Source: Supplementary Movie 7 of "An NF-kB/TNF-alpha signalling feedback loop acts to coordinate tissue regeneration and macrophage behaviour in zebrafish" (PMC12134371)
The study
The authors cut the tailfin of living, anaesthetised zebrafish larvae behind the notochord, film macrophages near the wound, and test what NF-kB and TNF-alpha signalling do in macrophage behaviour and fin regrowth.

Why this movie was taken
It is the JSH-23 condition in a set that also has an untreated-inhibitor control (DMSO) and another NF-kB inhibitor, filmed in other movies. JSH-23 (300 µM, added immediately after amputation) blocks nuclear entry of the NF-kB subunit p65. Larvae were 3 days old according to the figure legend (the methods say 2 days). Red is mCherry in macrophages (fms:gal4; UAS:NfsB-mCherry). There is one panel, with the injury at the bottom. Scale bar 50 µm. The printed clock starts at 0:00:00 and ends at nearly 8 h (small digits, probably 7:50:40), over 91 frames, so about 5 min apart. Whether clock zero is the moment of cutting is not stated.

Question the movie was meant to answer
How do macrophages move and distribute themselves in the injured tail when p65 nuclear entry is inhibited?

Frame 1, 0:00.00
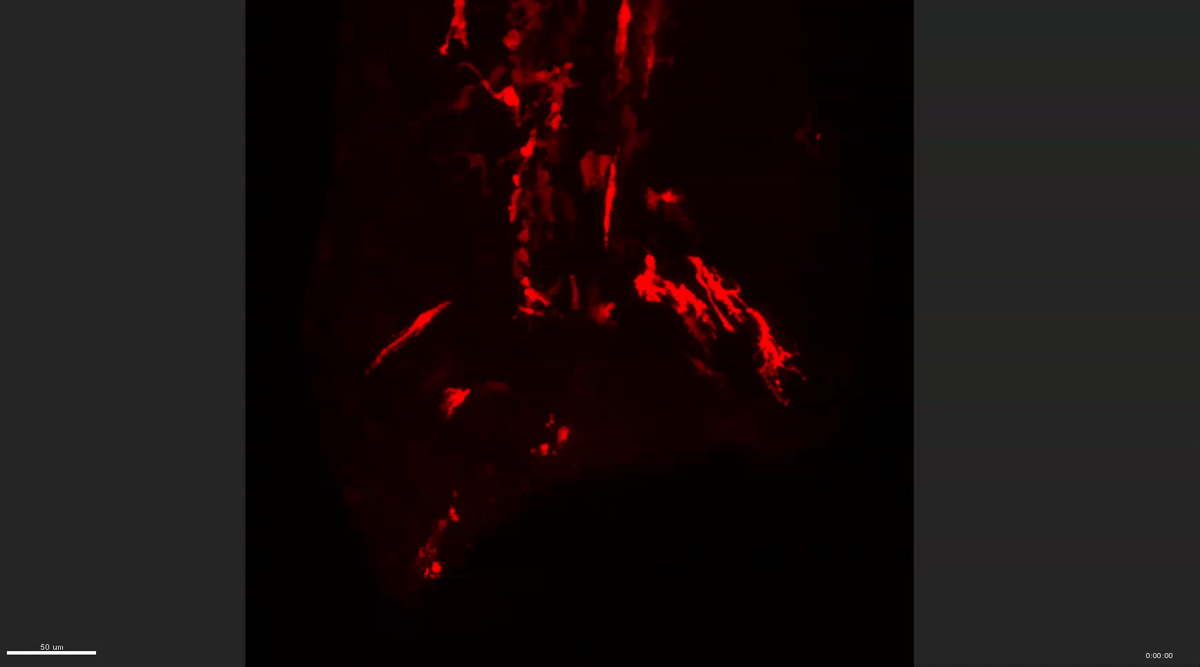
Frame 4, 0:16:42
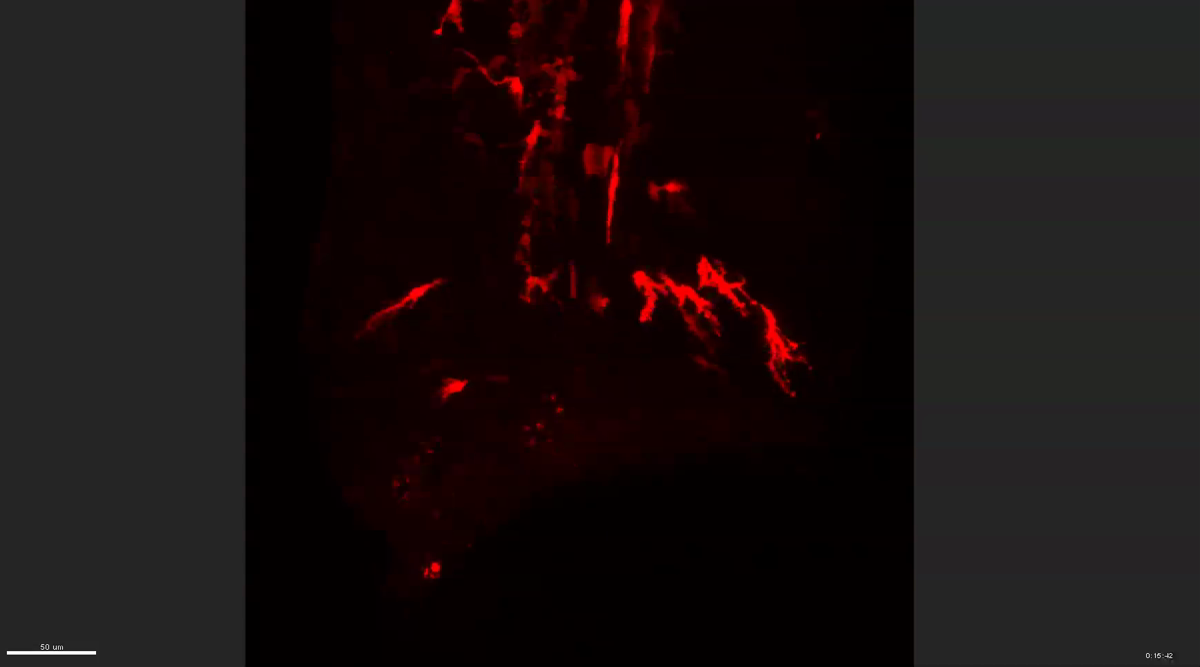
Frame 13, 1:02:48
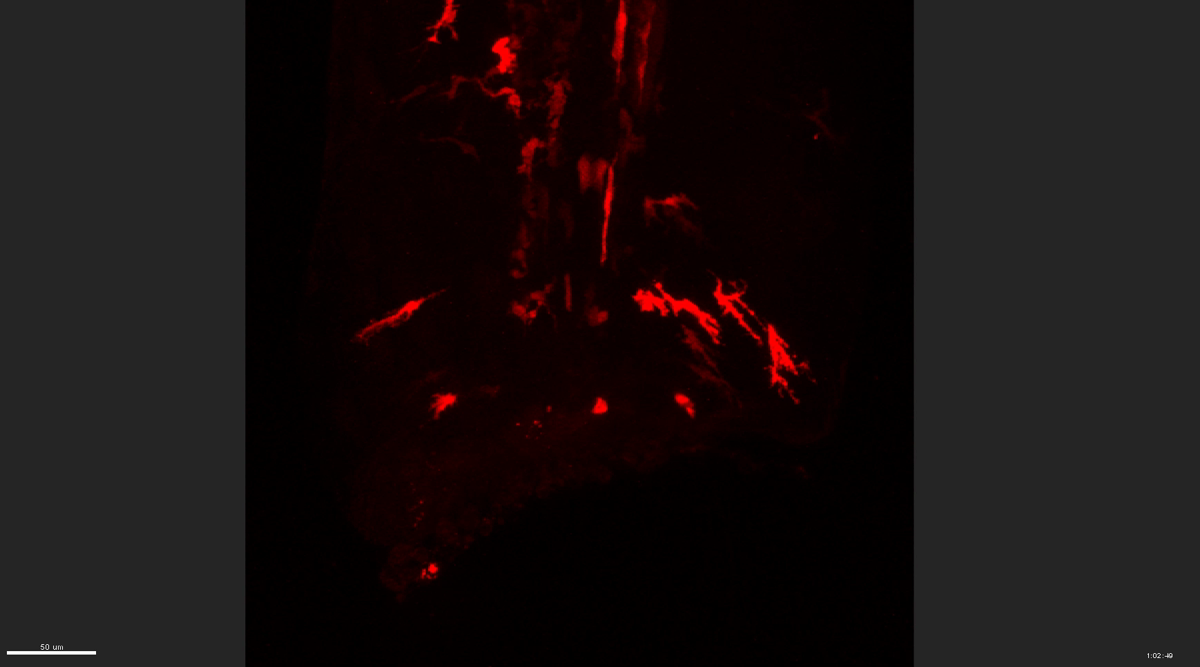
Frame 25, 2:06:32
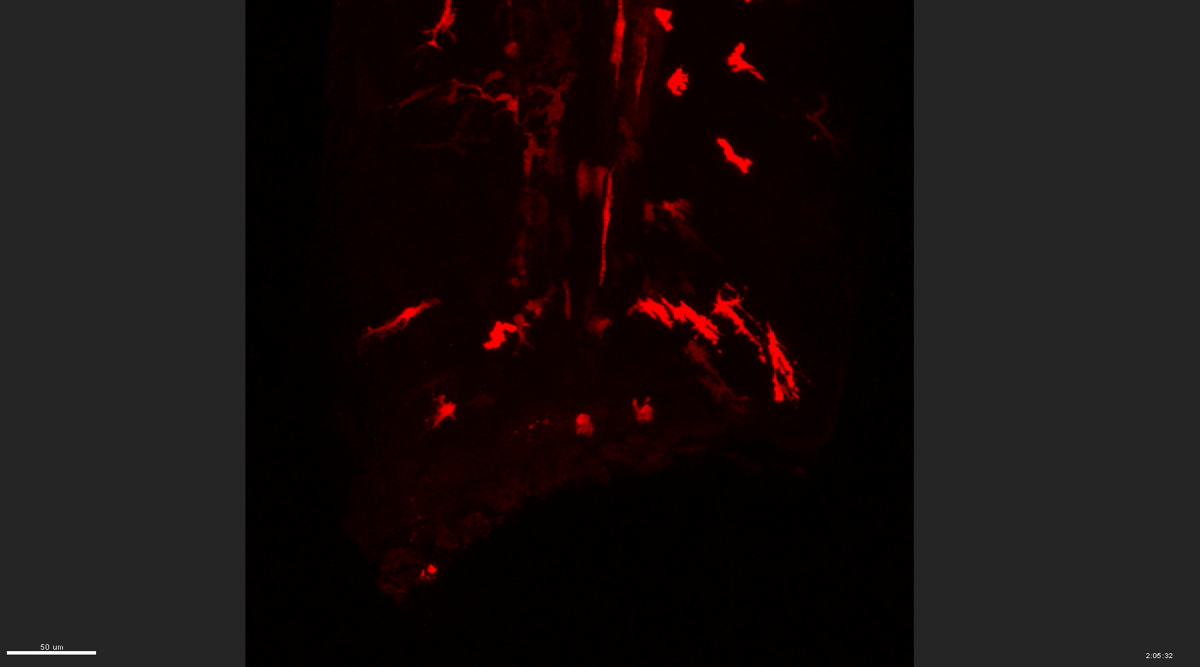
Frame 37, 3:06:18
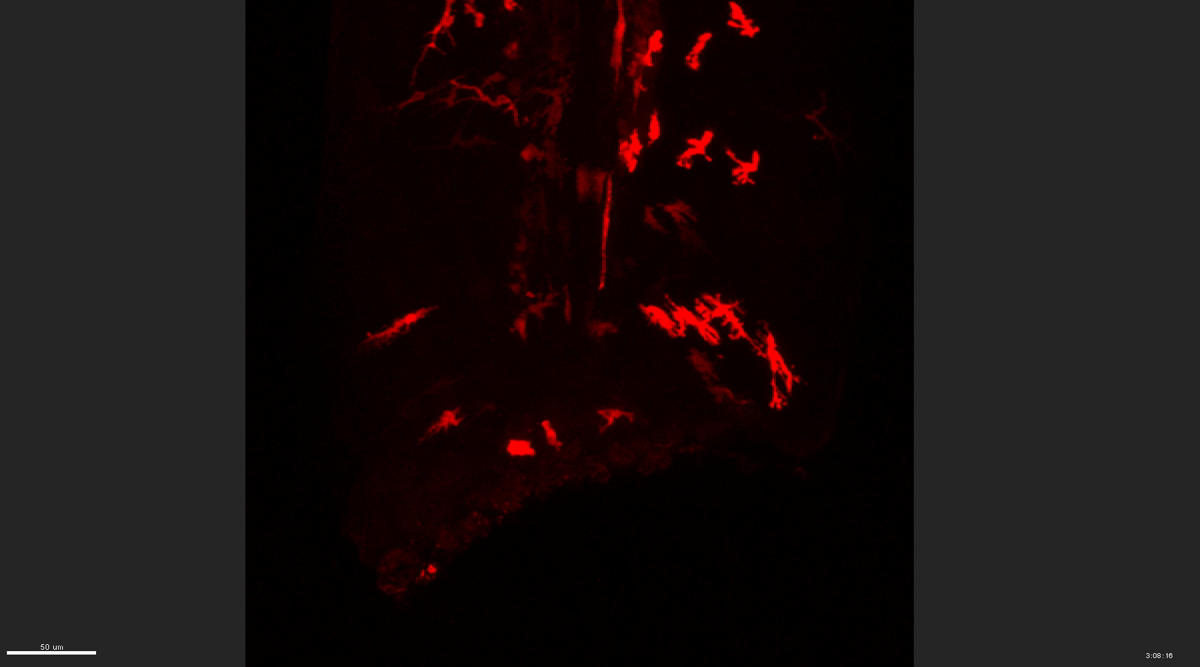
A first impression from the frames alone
Sessile fold cells on both flanks shorten from long slanted strands or spindles into compact brush-like or star-shaped cells. Frames: at the start the fold cells on the busier flank are long slanted strands that partly run together. By about frames 69-83 they are separate, evenly set, feathered bodies, and the third is star-shaped. The single spindle on the opposite flank likewise goes from long and thin to a short tuft, less than half its first length by eye. The notes treat these cells as a fixed background. Established: fin fold mesenchyme aligns with actinotrichia, and pigment cells can change shape. Inference: both sides remodel together, so the cause is probably tissue-wide, such as lost tension, actinotrichia disruption, shortening along the body axis or a wound-induced shape change. Contact with passing macrophages alone would not readily explain the side with little traffic.

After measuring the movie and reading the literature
Some stationary fin cells shorten after tail cut
Within hours after the tail was cut, one long stationary fin cell in a drug-treated fish and one in an undrugged fish pulled in by roughly half; smaller shape changes also occurred in an uncut fin, so the cut as the cause is likely but not shown, and similar changes after fin cutting are already published.

Not tested first: no cell-type marker, no image stack, one animal per condition, and no uninjured JSH-23 movie. Cause and cell identity are therefore inferred.

The fin fold holds roaming macrophages and stationary cells lying obliquely across it. The first reader said that the stationary cells on both flanks shorten. On the quiet flank the one spindle does: it went from 57 to about 24 µm and doubled in width, while its area stayed near 200 µm² for most of the movie. A lower threshold gave the same answer, although the cell dims towards the end. Most loss came from the medial end, and the wound edge hardly moved, so simple squeezing of the tissue is unlikely. It had fallen to about 31 µm before a macrophage touched it.

On the busy flank the claim is weaker. Of three cells, the fourth lost 39%, the third modestly shortened and became a star, and the first hardly changed shape. Some early strands were neighbours or macrophages lying together. Shortening by over 40% is thus seen in 1 of 4 cells here.

The drug is not required: in the DMSO fin 1 of 3 cells shortened from 50 to 28 µm, and the other two by 18% and 13%. The one BMS-345541 cell measured lost 13%, and several others in that fin stay long by eye. The other JSH-23 movie was not measurable. Across injured fins that makes 2 of 8 cells, against 0 of 4 in uninjured fins. But one uninjured cell ended 18% shorter, and its aspect ratio fell from 5.1 to 2.3, so milder change happens without a cut. The numbers are too small to prove a difference.

The source paper's figure for this experiment shows such cells but plots only macrophages; the text, Fig. 3 and Supplementary Fig. 4 examined do not discuss them. The nearest published result is Mateus et al.: mesenchymal cells in cut, but not uncut, larval fin folds lose elongation and round up. What remains new is only the slower, nearly in-place retraction to a brush or star in cells carrying a csf1r-driven reporter. Xanthophores can also retract and turn stellate, in adult patterning; whether these cells are xanthophores is untested.

My reading is an ordinary wound response, about 50%, with spontaneous or imaging-related change the main rival, about 32%. The useful lesson is practical: these cells are not a fixed background.

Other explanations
1. Spontaneous shape change of pigment or mesenchymal cells, or prolonged anaesthesia and imaging, unrelated to the cut: about 32%. For: one S8 cell loses aspect ratio and processes fluctuate in uninjured fins. Against: no uninjured cell of 4 shortened over 40% in 4.9 h.
2. Tissue contraction or lost tension: about 7%. Against direct squeezing: wound-edge outline moved within about 10 px (6 µm) after frame 13, and loss is mainly from one end. Apparent late narrowing of the fin (562 to 527 px at y300) cannot be read because the threshold was raised. A tension or actinotrichia trigger is untested.
3. JSH-23 effect: about 4% as sole cause, since DMSO shows it. A drug contribution to size is untested.
4. Tilt, focus, dimming or overlap: about 6% for the left spindle (it widens, area largely kept until late); overlap does explain part of the right flank.
5. Macrophage contact: about 1% for the left spindle; not excluded on the right flank.

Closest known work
Nearest: PMC3527495 (opened), Mateus et al. 2012. Same: in amputated, not uncut, larval fin folds, osteopontin:eGFP mesenchymal cells lose elongation and round up. Differs: other reporter, 2 dpf, onset 35 min, distal migration. Left as new: only slow, nearly in-place retraction ending as brush or star, in few csf1r-reporter cells of unknown type.
PMC5155543 (opened): xanthophores retract protrusions and become stellate next to melanophores in adult patterning; no wound.
PMC6602581 (opened): larval fin wounds, vimentin-positive mesenchymal cells and collagen; the passages read do not describe this retraction.
PMC3252360 (opened): no match for fms or xanthophore.
PMC7591588 (not opened, listing): mesenchymal pseudopodia encircle actinotrichia.

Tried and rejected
First DMSO and uninjured-upper seeds returned nothing, or only part of the series; redone in a check. The uninjured upper cell (30.5 to 40.4 µm, range 29-41) and DMSO spindle (e.g. 36.2 then 49.1 µm) jump with threshold and passing cells. A fractional threshold failed at frame 6. Merged right-flank lengths were not used. The last frames of S8 and S9 follow a gap of many hours (clocks 18:20 and 65:01) and were excluded. S4 was too short, crowded and bleached. My first version said no net shortening in uninjured fins; one S8 cell contradicts that and the claim was narrowed.

